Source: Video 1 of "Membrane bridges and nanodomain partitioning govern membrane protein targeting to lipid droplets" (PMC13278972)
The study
The authors track single molecules of proteins found in both the endoplasmic reticulum (ER) and lipid droplets in living human SUM159 breast cancer cells, and compare their motion in the two compartments.

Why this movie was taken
It is part of the basic description of how GPAT4, a lipid-synthesis enzyme, moves on one lipid droplet. GPAT4 carries a Halo tag, sparsely labelled with the dye JFX650; cells had oleic acid for about 3 h to induce droplets. Tracking is by MINFLUX, in two dimensions, at about 3.5 kHz with estimated precision below 15 nm. The movie is a plot, not a camera image: each dot is one localization, and earlier dots appear to stay on the plot. The droplet itself is not drawn. Axes are x and y in µm (y increases downward; field about 0.6 by 0.55 µm). The clock above gives seconds, from 94.15 to 96.99 s, shown 8 times slower than real time. The caption says "single molecules"; whether the dots come from one molecule or several is not stated.

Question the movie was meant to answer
How does GPAT4 move on a lipid droplet, and how are its positions distributed in space and over time?

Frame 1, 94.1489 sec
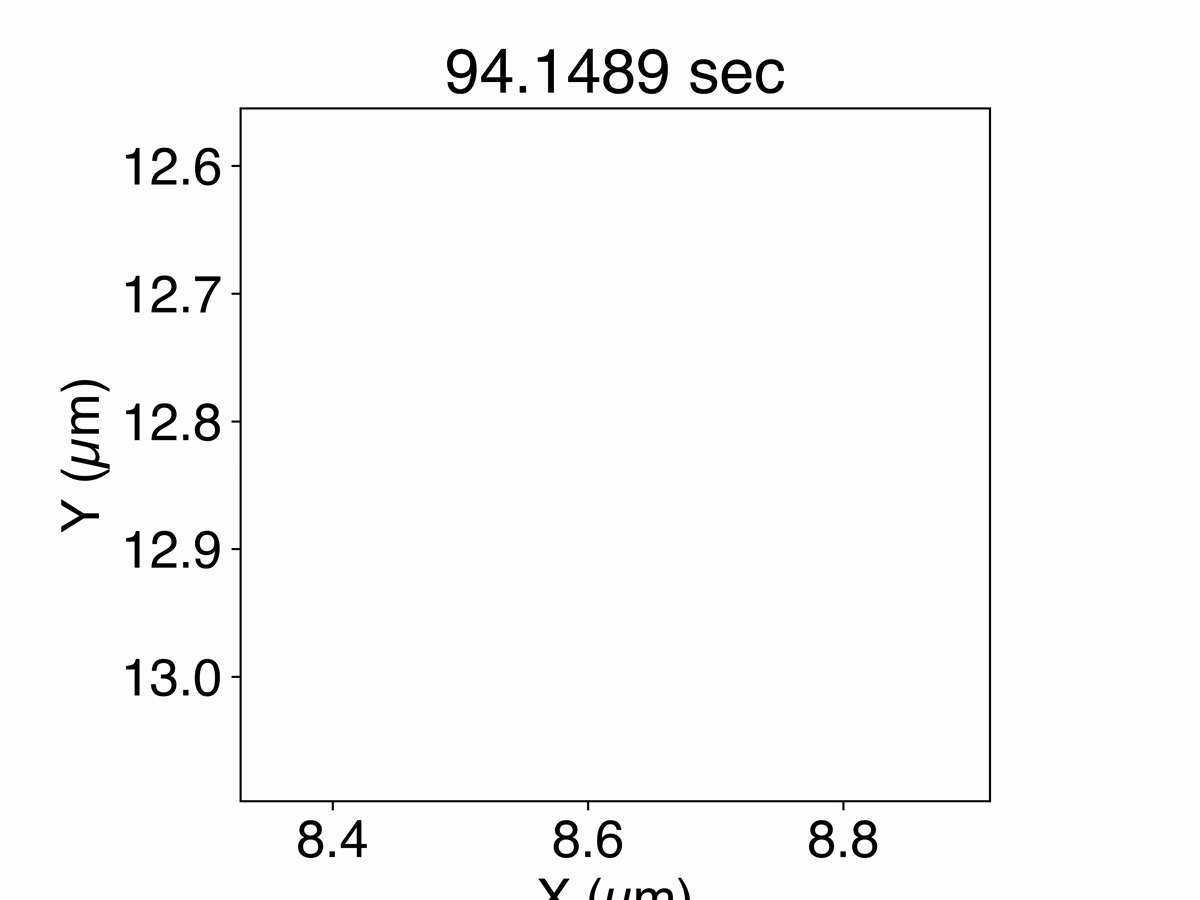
GPAT4 catalyses the first step of glycerolipid synthesis, joining a fatty acyl-CoA to glycerol-3-phosphate, and it can work in both the ER and lipid droplets. These cells have had about 3 h of oleic acid, which they activate to oleoyl-CoA and build into triglyceride. The triglyceride collects as an oil core under a single phospholipid monolayer. From other work, GPAT4 sits in membranes through a hydrophobic hairpin with both ends facing the cytosol, so it can fit either the ER bilayer or the droplet monolayer, and it reaches growing droplets late, through membrane bridges from the ER.

The movie asks what the enzyme does once there: diffuse freely over the surface, pause, or stay in restricted patches. At about 3.5 kHz, positions come roughly every 0.3 ms, fast enough to follow lateral diffusion inside one droplet. Because tracking is two-dimensional, movement around a curved surface will be flattened, and steps toward or away from the viewer will look shortened.

At 94.1489 s no GPAT4 position has yet been plotted, so the enzyme's motion and the droplet's outline are both still unknown. The empty field marks the start of the record and does not mean that the droplet lacks GPAT4, since most copies are probably unlabelled.

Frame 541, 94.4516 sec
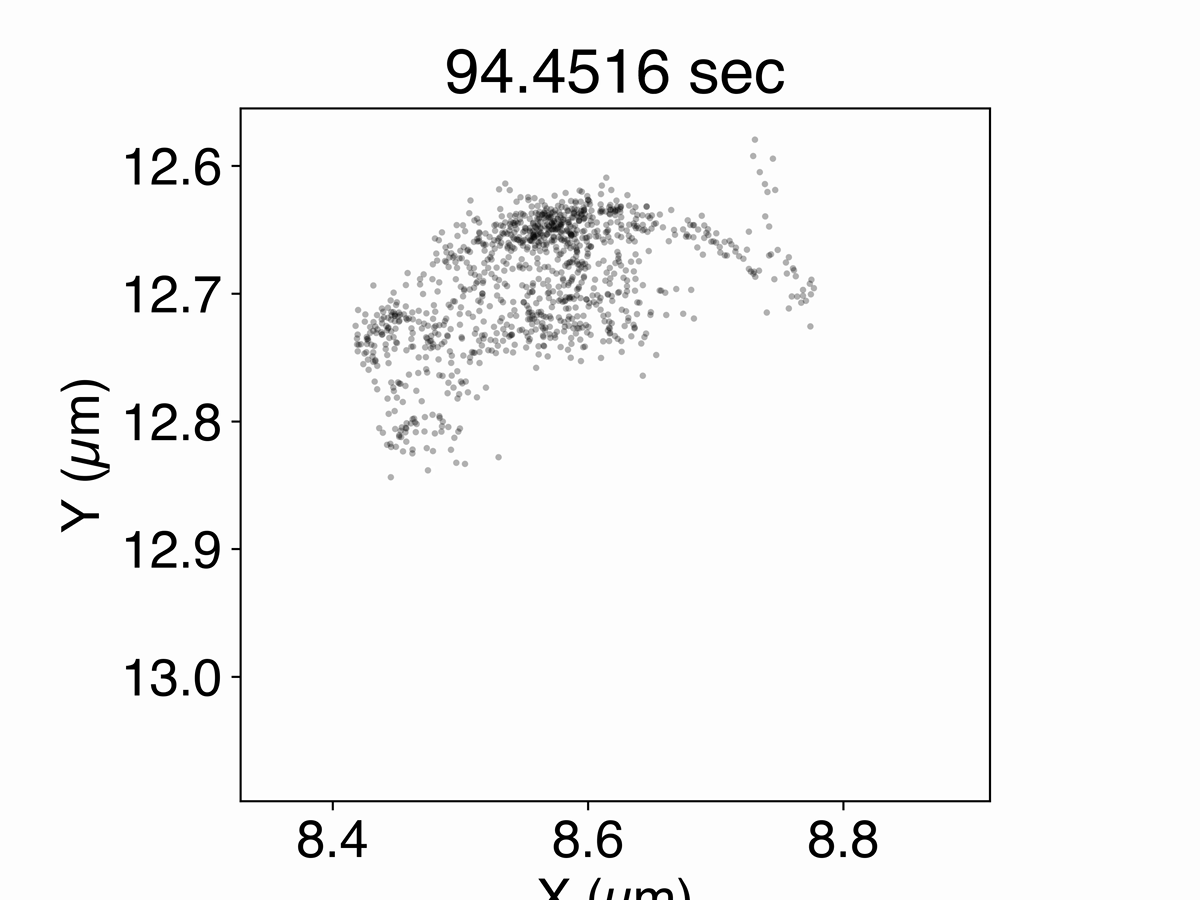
GPAT4 is moving laterally and ranging widely, but not evenly. Its first positions, all within 3 ms, run inward along a short string outside the arc. It then follows a narrow arc about 0.25 µm long from right to left by about 94.186 s, probably the droplet's rim seen edge-on. Over the next 40 ms it lingers within roughly 0.1 µm near the top. It then drops into the area the arc encloses, reaches the lower left by about 94.305 s, returns to the top by 94.36 s, walks to the left margin by 94.38 s, and crosses back to the center by 94.44 s. Each group of positions joins the next without a large jump, which suits one molecule diffusing in the monolayer, though it does not prove it.

The dense patch may mark a brief slowdown from crowding or binding. Flattening of the curved surface also concentrates rim positions, but would not hide travel along the rim, so chance lingering remains possible.

The string covers about 0.1 µm in 3 ms, two to three times the enzyme's later pace over that time, and belongs to the opening of the record, when MINFLUX homes in on a newly found dye [PMC12241495]. That makes tracking settling the likelier reading, but arrival over an ER bridge is not excluded. The lower part remains unvisited, so 0.3 s has sampled only part of the surface.

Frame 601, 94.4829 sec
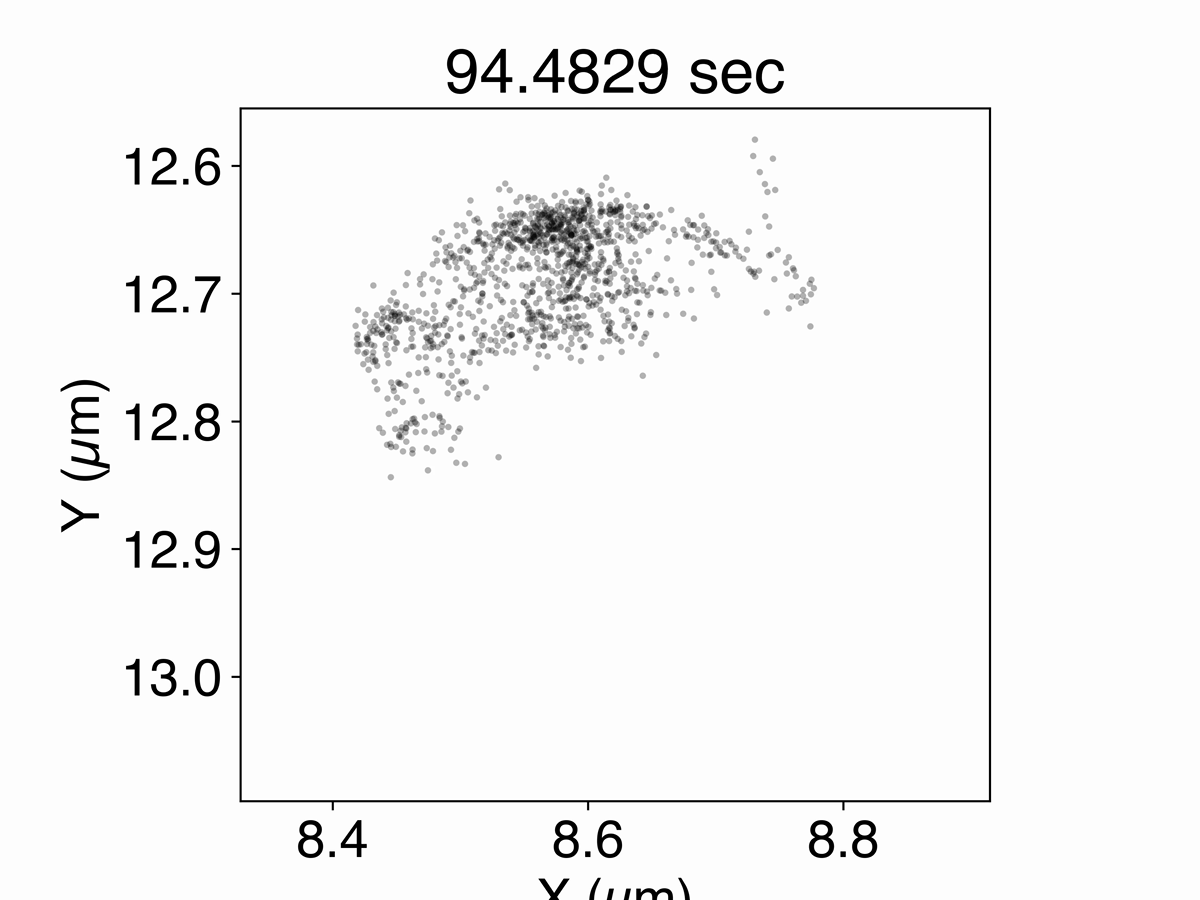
GPAT4 stays local for most of these 31 ms, diffusing back over surface it has already visited. New positions first fill in just beneath the dense patch, mostly within about 0.1 µm. By 94.479 s they spread toward the right side of the enclosed area, and by 94.483 s a few lie just inside the right-hand arc. The left margin and lower-left area gain no obvious positions, and the lower part of the field remains empty.

The filling between patch and interior suggests the two are continuous membrane, with no lasting barrier. It also weakens the idea of stable trapping in the patch, although brief binding or local crowding remains possible. Revisiting nearby sites is expected of a random walk, so this short stay need not mean confinement.

Positions arrive at a steady rate throughout and each group touches the one before, so continuity of a single molecule is well supported here.

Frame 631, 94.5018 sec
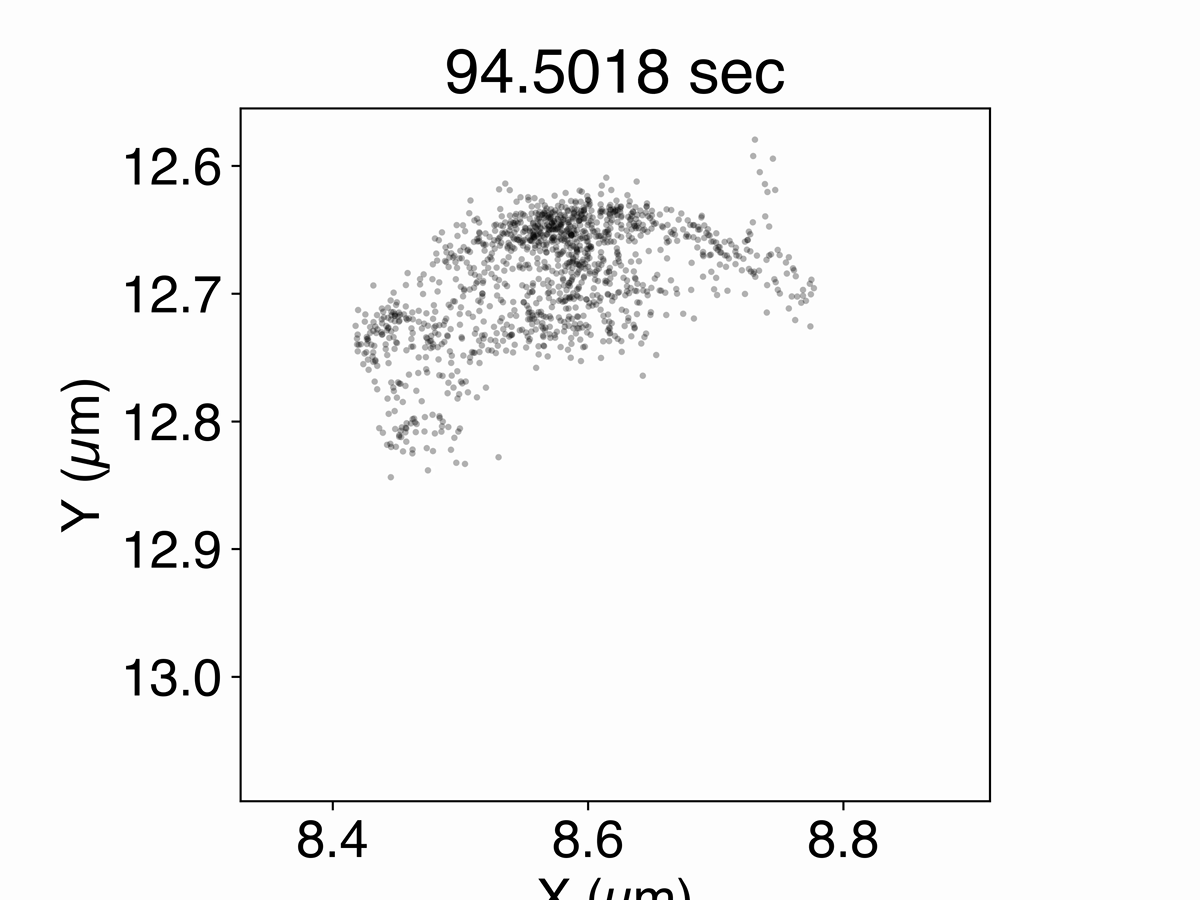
GPAT4 makes a short excursion along the right-hand arc and then heads back toward the top of the droplet. By 94.493 s new positions thicken the right-hand arc, out to near the base of the outlying string. By 94.497 s they begin to bridge the sparse stretch between that arc and the top, and by 94.502 s they gather just to the right of the dense patch. The return covers about 0.1 µm in roughly 14 ms, with no clear pause.

The enzyme re-enters the narrow band it traced at the start, about 0.3 s earlier, which supports a lasting membrane boundary, probably the droplet's rim. A thin ER tubule against the droplet could give a similar band. Filling the sparse stretch suggests that gap was undersampled, not a barrier. The reversal fits diffusion better than steady directed transport: over 14 ms the enzyme has typically moved about 0.06 µm, so a run of 0.1 µm is quick but not exceptional. The outer string gains no clear positions, and the lower part remains unvisited.

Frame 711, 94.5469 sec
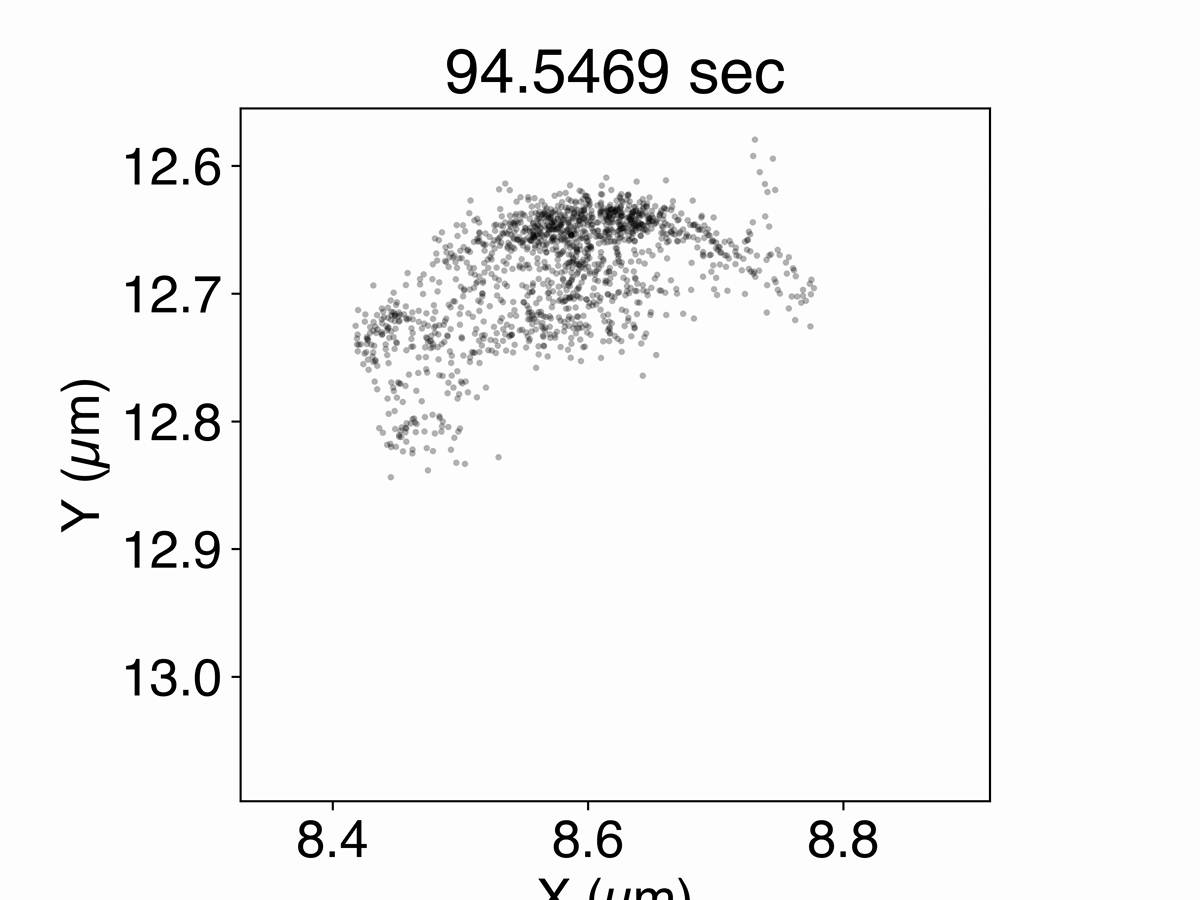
GPAT4 stops ranging and lingers at the top of the droplet for about 45 ms. Nearly all its new positions fall along roughly 0.1 µm of the upper arc, building a second dense patch just right of the first until the two merge. The right-hand arc, outer string, left margin and lower area gain no clear positions.

At its average pace so far, the enzyme would typically move about 0.11 µm in 45 ms; here its mean position wanders over only about 0.04 µm along the rim. The stay therefore hints at slowing, perhaps from transient binding or local crowding, but one random walk makes a pause this long by chance now and then. Motion toward or away from the viewer at the rim would also be hidden.

Because the new patch sits beside the old one, a single fixed binding site explains both poorly; a slower zone or repeated brief pauses would fit better. Positions keep arriving at the usual rate, so the lingering is not a gap in the tracking.

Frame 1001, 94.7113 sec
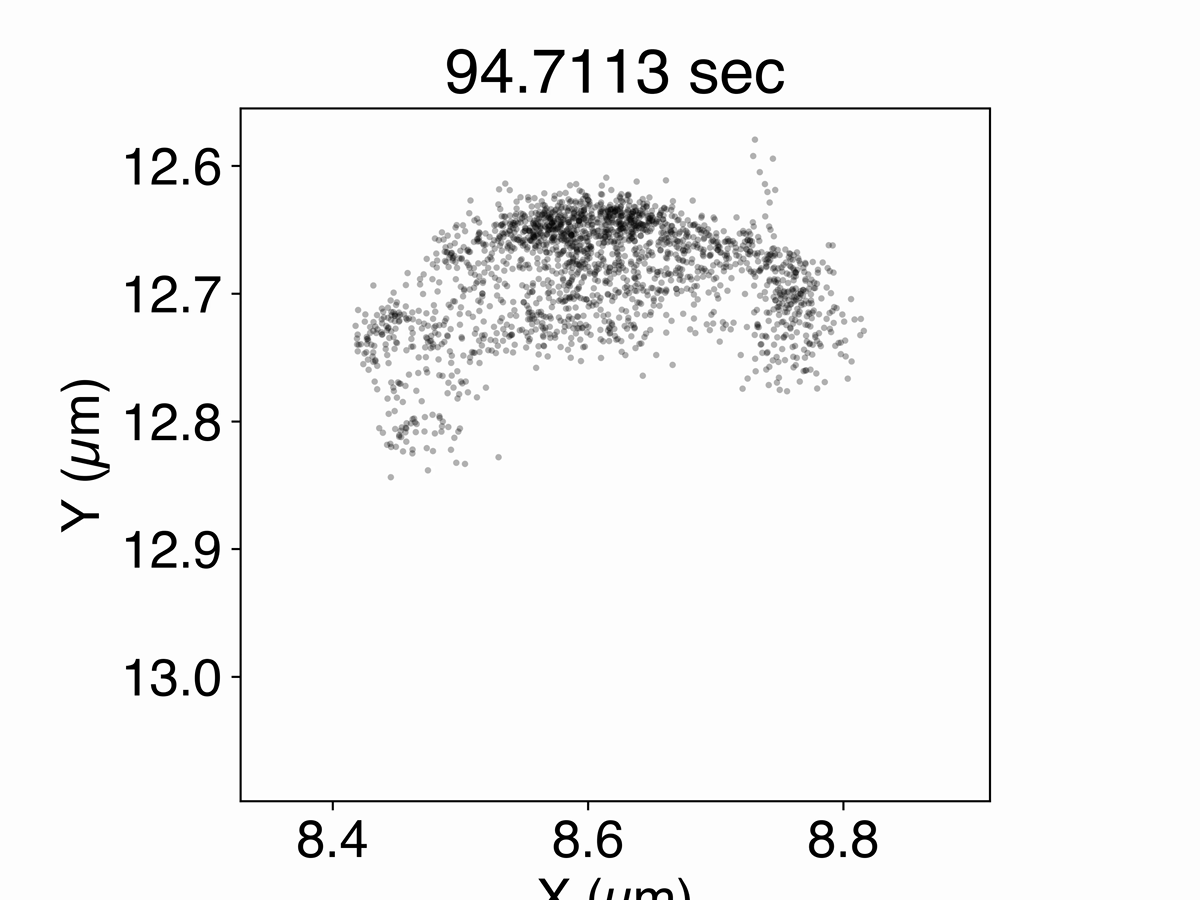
GPAT4 ends its stay at the top and starts ranging again almost at once. It runs about 0.15 µm to the left shoulder by 94.560 s, returns across the top within 10 ms, dips into the face right of center by 94.574 s, and touches the top left once more by 94.594 s. It then reaches the right-hand arc by 94.607 s, turns down the flank by about 94.650 s, some 0.05 µm farther than before, and by 94.711 s has wandered back inward over the sparse surface between flank and center.

This release argues against stable trapping at the top and favors transient slowing or chance lingering. The quick left-and-back sweep covers in under 20 ms a distance the enzyme would usually need much longer for, so its motion looks uneven from one moment to the next. A second dense cluster on the flank also weakens the idea that the top is a uniquely slow zone; rim projection could concentrate positions at both sites. The downward-curving boundary, now about 0.4 µm across, fits a rounded droplet better than a straight ER tubule. The outer string gains no clear positions, giving no sign of repeated exchange there, and the lower part remains unvisited after nearly 0.6 s.

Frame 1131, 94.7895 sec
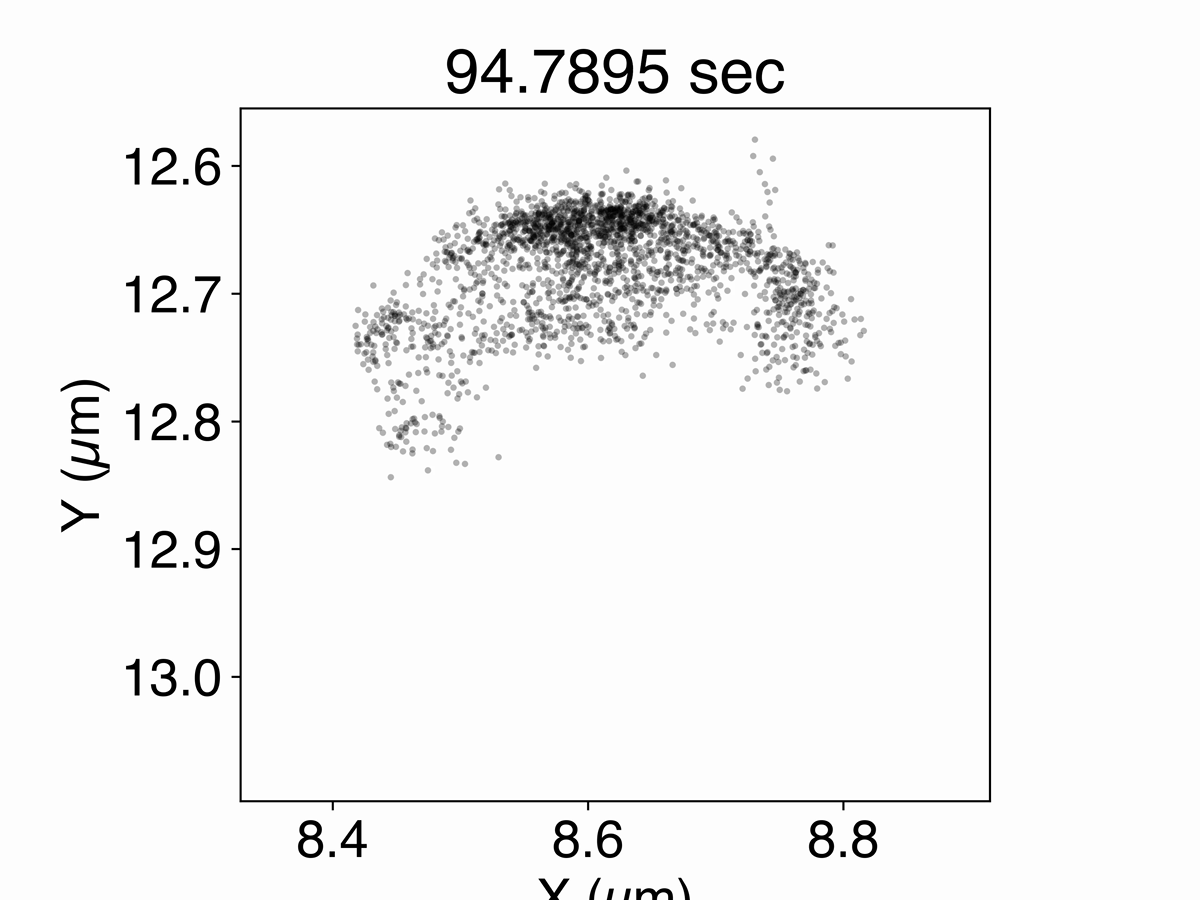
GPAT4 is back at the top of the droplet and sweeps across it for most of these 78 ms. It leaves the surface just inside the right flank, reaches the top by about 94.726 s and the left shoulder by 94.74 s, then returns to the dense patch in roughly 5 ms. There it stays until about 94.767 s, deepening the patch and the membrane just below it. By 94.790 s more positions lie right of the patch, on the upper arc leading to the right flank. The flank itself, the left margin, the lower-left area and the outer string gain no clear positions.

The enzyme left this zone and returned, so any holding there is reversible. Its spread over about 0.2 µm of arc fits local diffusion better than attachment to one fixed site. Rim projection alone should concentrate positions all along the edge, so the excess at the top suggests either a recurring slow zone or uneven chance sampling; 0.64 s of wandering cannot decide. New positions follow the original band, so the droplet has probably moved little. The lower part remains unvisited.

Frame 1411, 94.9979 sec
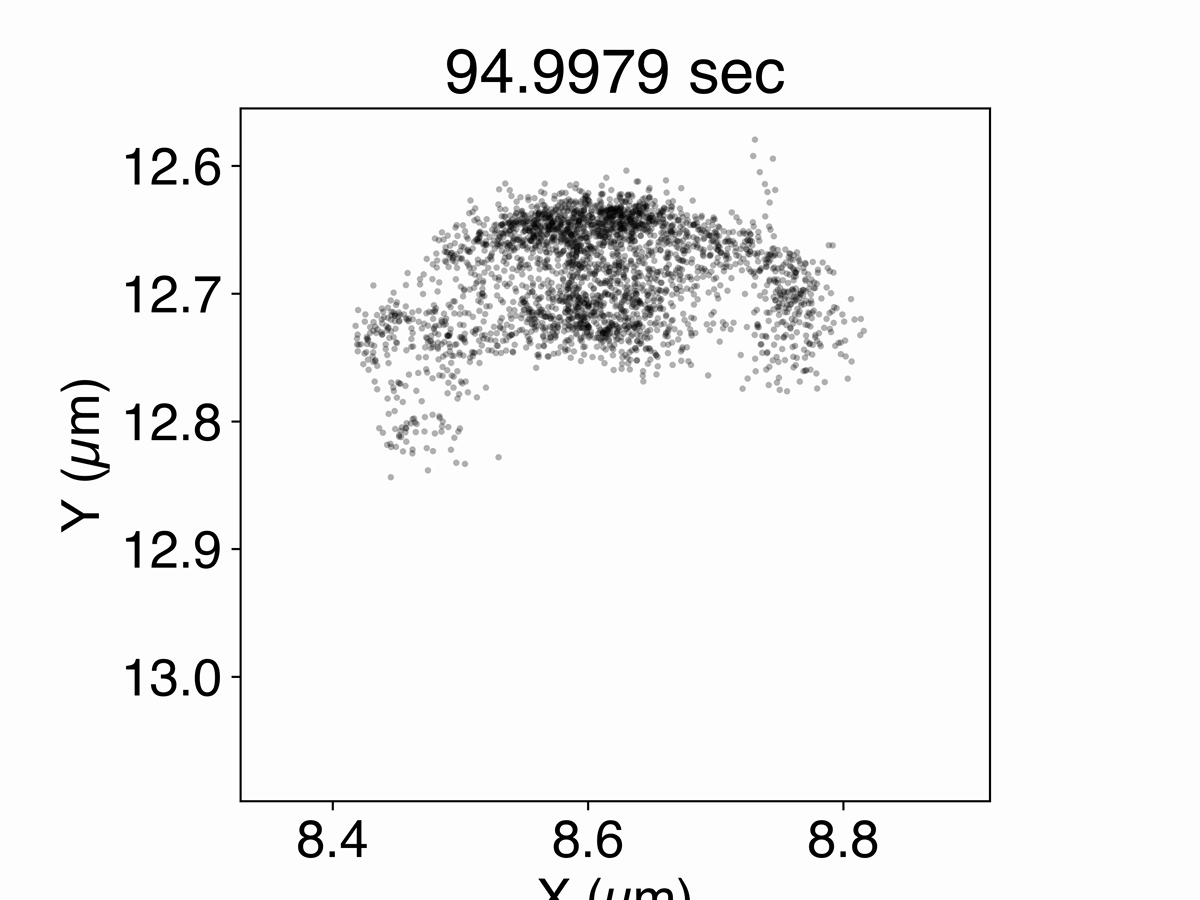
GPAT4 leaves the rim and spends most of these 208 ms over the droplet's face, well inside the upper arc. By 94.827 s it crosses the left interior to the left margin, and by about 94.84 s it is back at the center below the dense patch. For the next 150 ms it stays there, building a second dense zone about 0.1 µm across. The flanks and outer string gain no clear positions.

This cluster lies away from the presumed rim, so edge-on flattening alone explains it poorly. Positions also arrive about a quarter more slowly here than along the rim, as expected if the dye yields less light because the enzyme is on the top or bottom of the droplet, away from the focal plane. Local crowding, brief binding or chance revisiting could each explain the stay, and lingering is clearly not unique to the top.

After 0.85 s the lower part is still unvisited. A random walk at the enzyme's average pace would more often than not have reached it, but misses it often enough that this only hints at restricted access, perhaps by an ER contact. Positions there could also be missed by the tracking.

